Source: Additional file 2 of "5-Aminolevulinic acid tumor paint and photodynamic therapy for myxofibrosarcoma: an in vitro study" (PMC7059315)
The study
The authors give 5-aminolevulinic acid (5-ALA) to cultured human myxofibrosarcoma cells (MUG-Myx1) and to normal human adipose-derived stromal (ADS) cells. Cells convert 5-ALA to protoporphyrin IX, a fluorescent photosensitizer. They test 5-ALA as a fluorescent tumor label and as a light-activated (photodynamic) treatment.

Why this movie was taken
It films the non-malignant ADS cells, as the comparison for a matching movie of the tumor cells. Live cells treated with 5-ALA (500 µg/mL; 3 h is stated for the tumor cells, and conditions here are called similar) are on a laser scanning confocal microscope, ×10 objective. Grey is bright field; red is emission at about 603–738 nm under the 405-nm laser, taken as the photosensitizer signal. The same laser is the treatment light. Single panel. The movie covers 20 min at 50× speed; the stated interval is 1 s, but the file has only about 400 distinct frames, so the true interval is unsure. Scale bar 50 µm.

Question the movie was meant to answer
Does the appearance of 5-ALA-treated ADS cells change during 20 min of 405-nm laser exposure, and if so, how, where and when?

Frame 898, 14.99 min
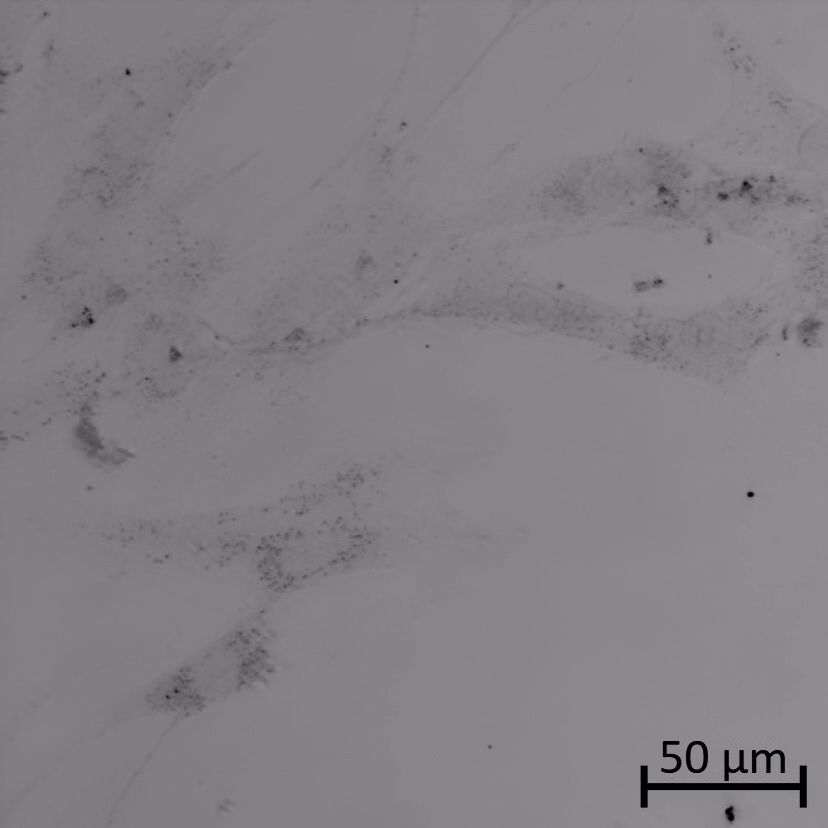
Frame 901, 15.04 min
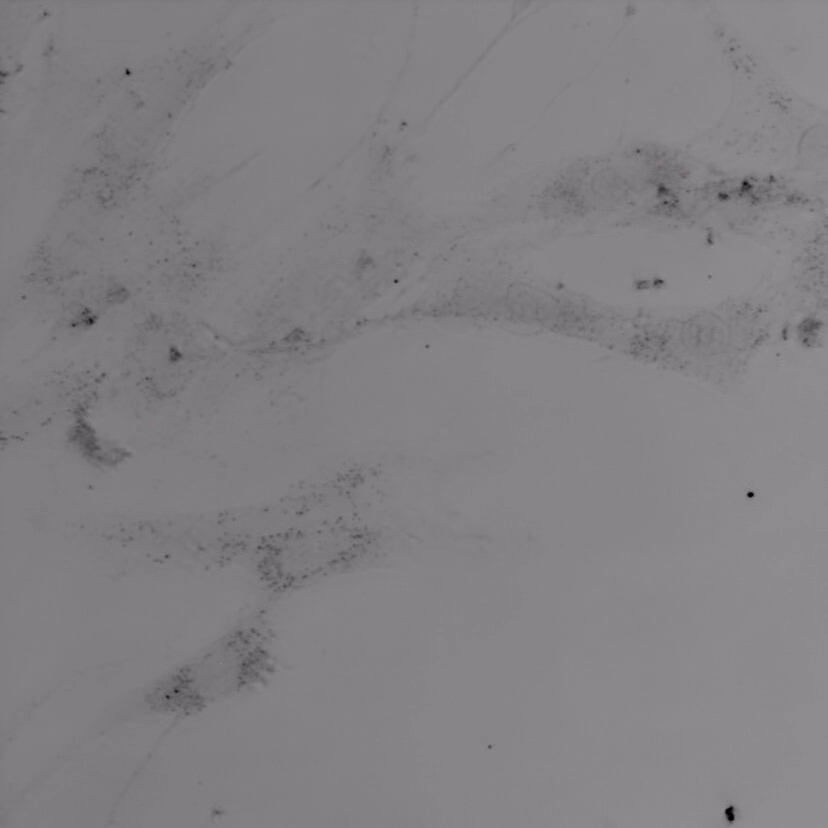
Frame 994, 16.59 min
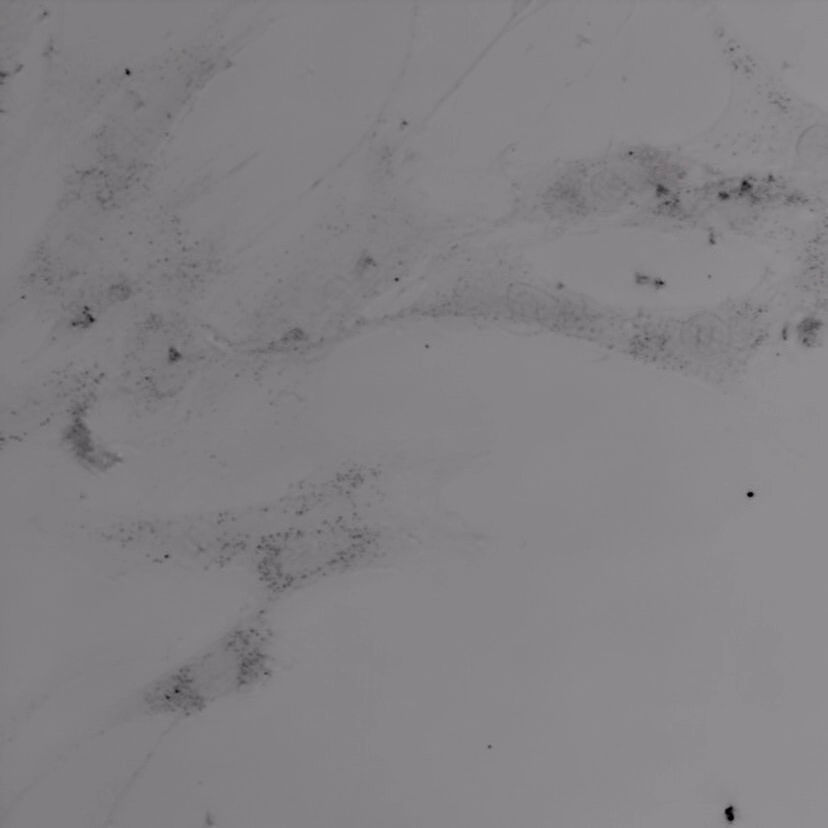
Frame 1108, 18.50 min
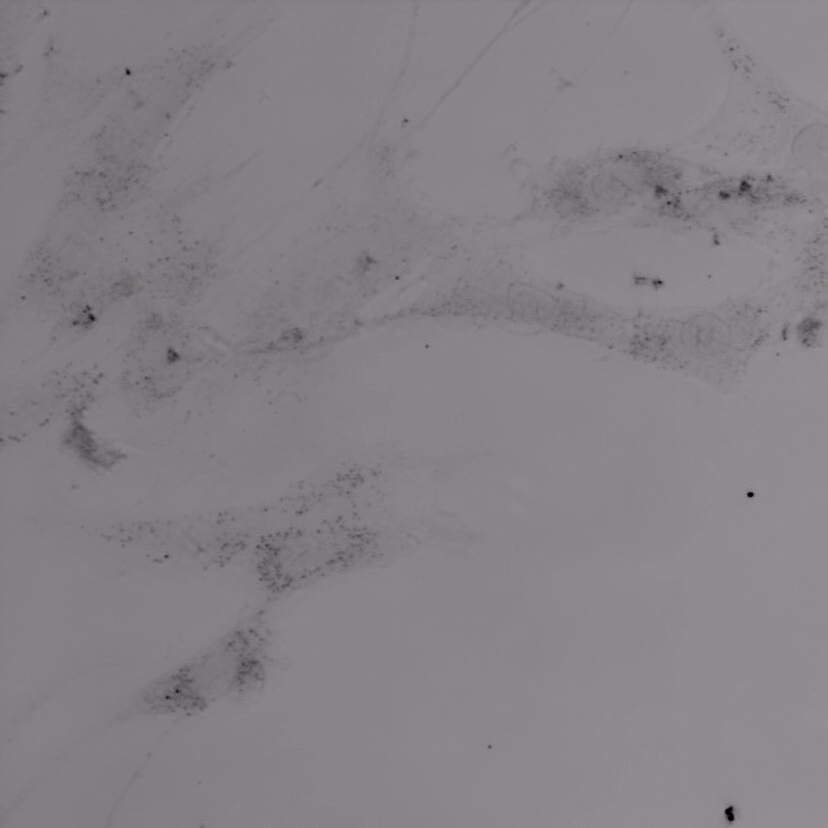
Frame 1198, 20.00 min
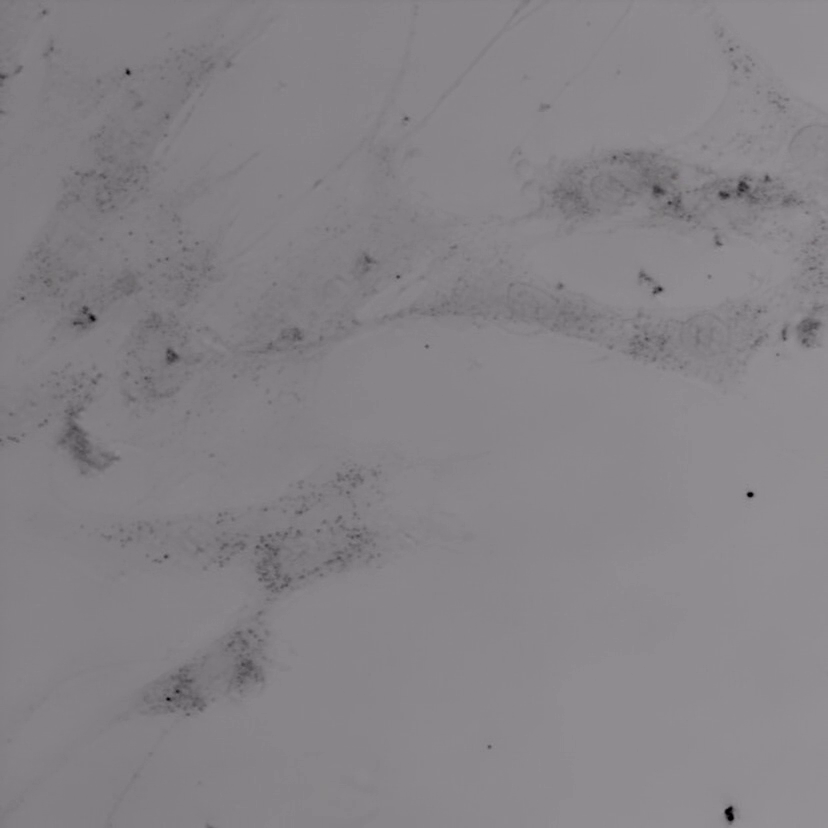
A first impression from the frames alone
The cell that compacts and forms bleb-like bulges had little visible photosensitizer, while the brightest cell keeps its outline. Seen: the weakly labelled cell becomes dense, loses a thin sheet and shows rounded outlines at its edge. The long brightest cell stays spread to 20.00 min. Established: singlet oxygen acts close to where it forms, so porphyrin load should help predict damage. Inference: injury here may depend more on antioxidant reserve, adhesion, prior ill health (dark clumps touch this cell), porphyrin already bleached or lost before filming, or direct 405-nm sensitivity. It is one cell against one cell, so the mismatch is real but its generality is unknown.

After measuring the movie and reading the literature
Dimmest cell contracts; brightest keeps shape but changes
In one field of light-exposed normal stromal cells, the one cell with almost no visible photosensitizer pulled in and formed bubbles late, while the brightest cell kept its outline but was not unchanged: its nuclei became visible and its granules slowed.

No light-only control, 5-ALA-only control, viability dye or second ADS field exists, so cause is untested. What can be said concerns one field.

Of 8 nucleus-centred regions, 1 clearly contracts and blebs, and it is the least red: 0.01 around its nucleus against 5.32 in the brightest cell. It is not certainly empty, since its clump-bearing right part carries weak red (0.33) and the display may clip. Its upper edge moves 17 um, slowly from the start and faster after about 10 min. Its thin sheet retracts 14 um from about 15.3 min, and round outlines about 5 um wide follow at 16.5-17.7 min. Fixed debris stays still and sharp. The first reader's mismatch is therefore real.

The brightest cell keeps its outline but changes. Its two nuclei (one or two cells) stand out with half-rise at 8.8 and 10.0 min, against 14.6-15.7 min in three low-red nuclei; three other nuclei were not measured. Its granules slow from 0.54 to 0.25 px/min. Over the 8 regions, more red goes with less later motion (Spearman -0.88; -0.82 without the granular cell), in a test chosen after seeing the data.

Several results weaken a simple dose story. The granular cell's nucleus also begins to change at about 5 min. Motion falls in 5 of 8 regions, two of them low in red, and the second-reddest region slows but recovers after 15 min. Better contrast in the bright cell improves tracking and may account for part of its slowing. So lasting slowing rests on one bright strip.

My leading inference, at about 0.35, is that load changes the form of the response: a heavily loaded cell may lose energy or stiffen before it can contract. The nearest paper opened shows low dose giving apoptosis and high dose preventing nuclear fragmentation, with other dyes in leukaemic cells; damage without blebs is also published. Prior ill health of the granular cell is almost as likely (0.30), with neighbour signals and direct violet light behind it. The mismatch thus cannot show that porphyrin fails to predict injury, because blebbing and outline may not measure injury.

The source paper states that ADS cells were unaffected and showed no vesicles; one cell here contradicts that. It does not show that the cell died. Figs 4 and 5 were opened; neither shows ADS cells under the laser. The tumor movie could not be scored per cell.

Next: many fields scored for initial porphyrin, granule motion, contraction and membrane integrity, with both missing controls.

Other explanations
1. The granular cell was already unwell or retracting (0.30). For: dark clumps at its edge, slow movement from the first minutes, almost no porphyrin; ADS cells in the flow data have a small low-fluorescence peak, and the caption calls the tumor low peak 'unresponsive or dead cells'. Against: acceleration after 10 min and a sudden sheet retraction at 15.3 min. No pre-exposure frames.
2. Signals from damaged neighbours (0.13). For: the cell lies across a gap from the brightest; bystander death is published within about 80 um. Untested here.
3. Direct 405-nm or medium toxicity (0.12). For: low red, late onset. Needs a light-only control, which does not exist.
4. Antioxidant or adhesion difference (0.05). Untested.
5. Focus, contrast or display effect behind the nuclear and granule changes in the bright cell (0.05 as the whole cause, more as part). Fixed debris stays sharp, but local cell height is not measured. It would not explain the 14-um retraction and blebs.

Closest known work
Nearest opened: PMC2362416 (passages): low photosensitizer dose gives apoptosis, high dose morphological necrosis with nuclear fragmentation prevented and proposed lamin cross-linking. Same: dose changes the form of the response. Differs: leukaemic cells, DTHe and hypericin, populations over hours. Left as new: one normal-cell field where the least red cell blebs and the reddest does not within 20 min.
PMC5256096 (opened, passages): porphyrin PDT gives blebs in tumor cells and none in non-tumoral cells. Same: damage without blebs. Differs: between lines, hours later.
PMC4284736 (opened, passages): ZnPc incubation time changes death type and nuclear morphology.
PMC6829494 (opened, passages): bystander death around one photoactivated melanoma cell, for rival 2.
PMC10380283 (opened, passages): nitric-oxide bystander effects of ALA-PDT, hours later.
PMC4613209 (search listing only): sub-lethal Photofrin PDT lowers mitochondrial potential.
None of 10 searches returned this same-field comparison; that is a limited search.

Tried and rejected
Stage drift: fixed debris under 1 px. Gross focus loss: debris contrast steady. Dense optical flow: unreliable in empty background and at the scale bar, which comes and goes. Texture at the bright upper margin: contaminated by floating debris. Correlation and squared-change motion: same trend but open to red-overlay noise, replaced by granule displacement, which gave a weaker result for E. Other round outlines (mid cell, right tip, lower-left cell) are too faint to count. Tumor movie: my red readings sampled only two thin-process positions (0.89, 1.22), too few to claim that blebs prefer dim cells; that earlier claim is withdrawn. Minutes assume 20 min in total; true frame interval is unsure.

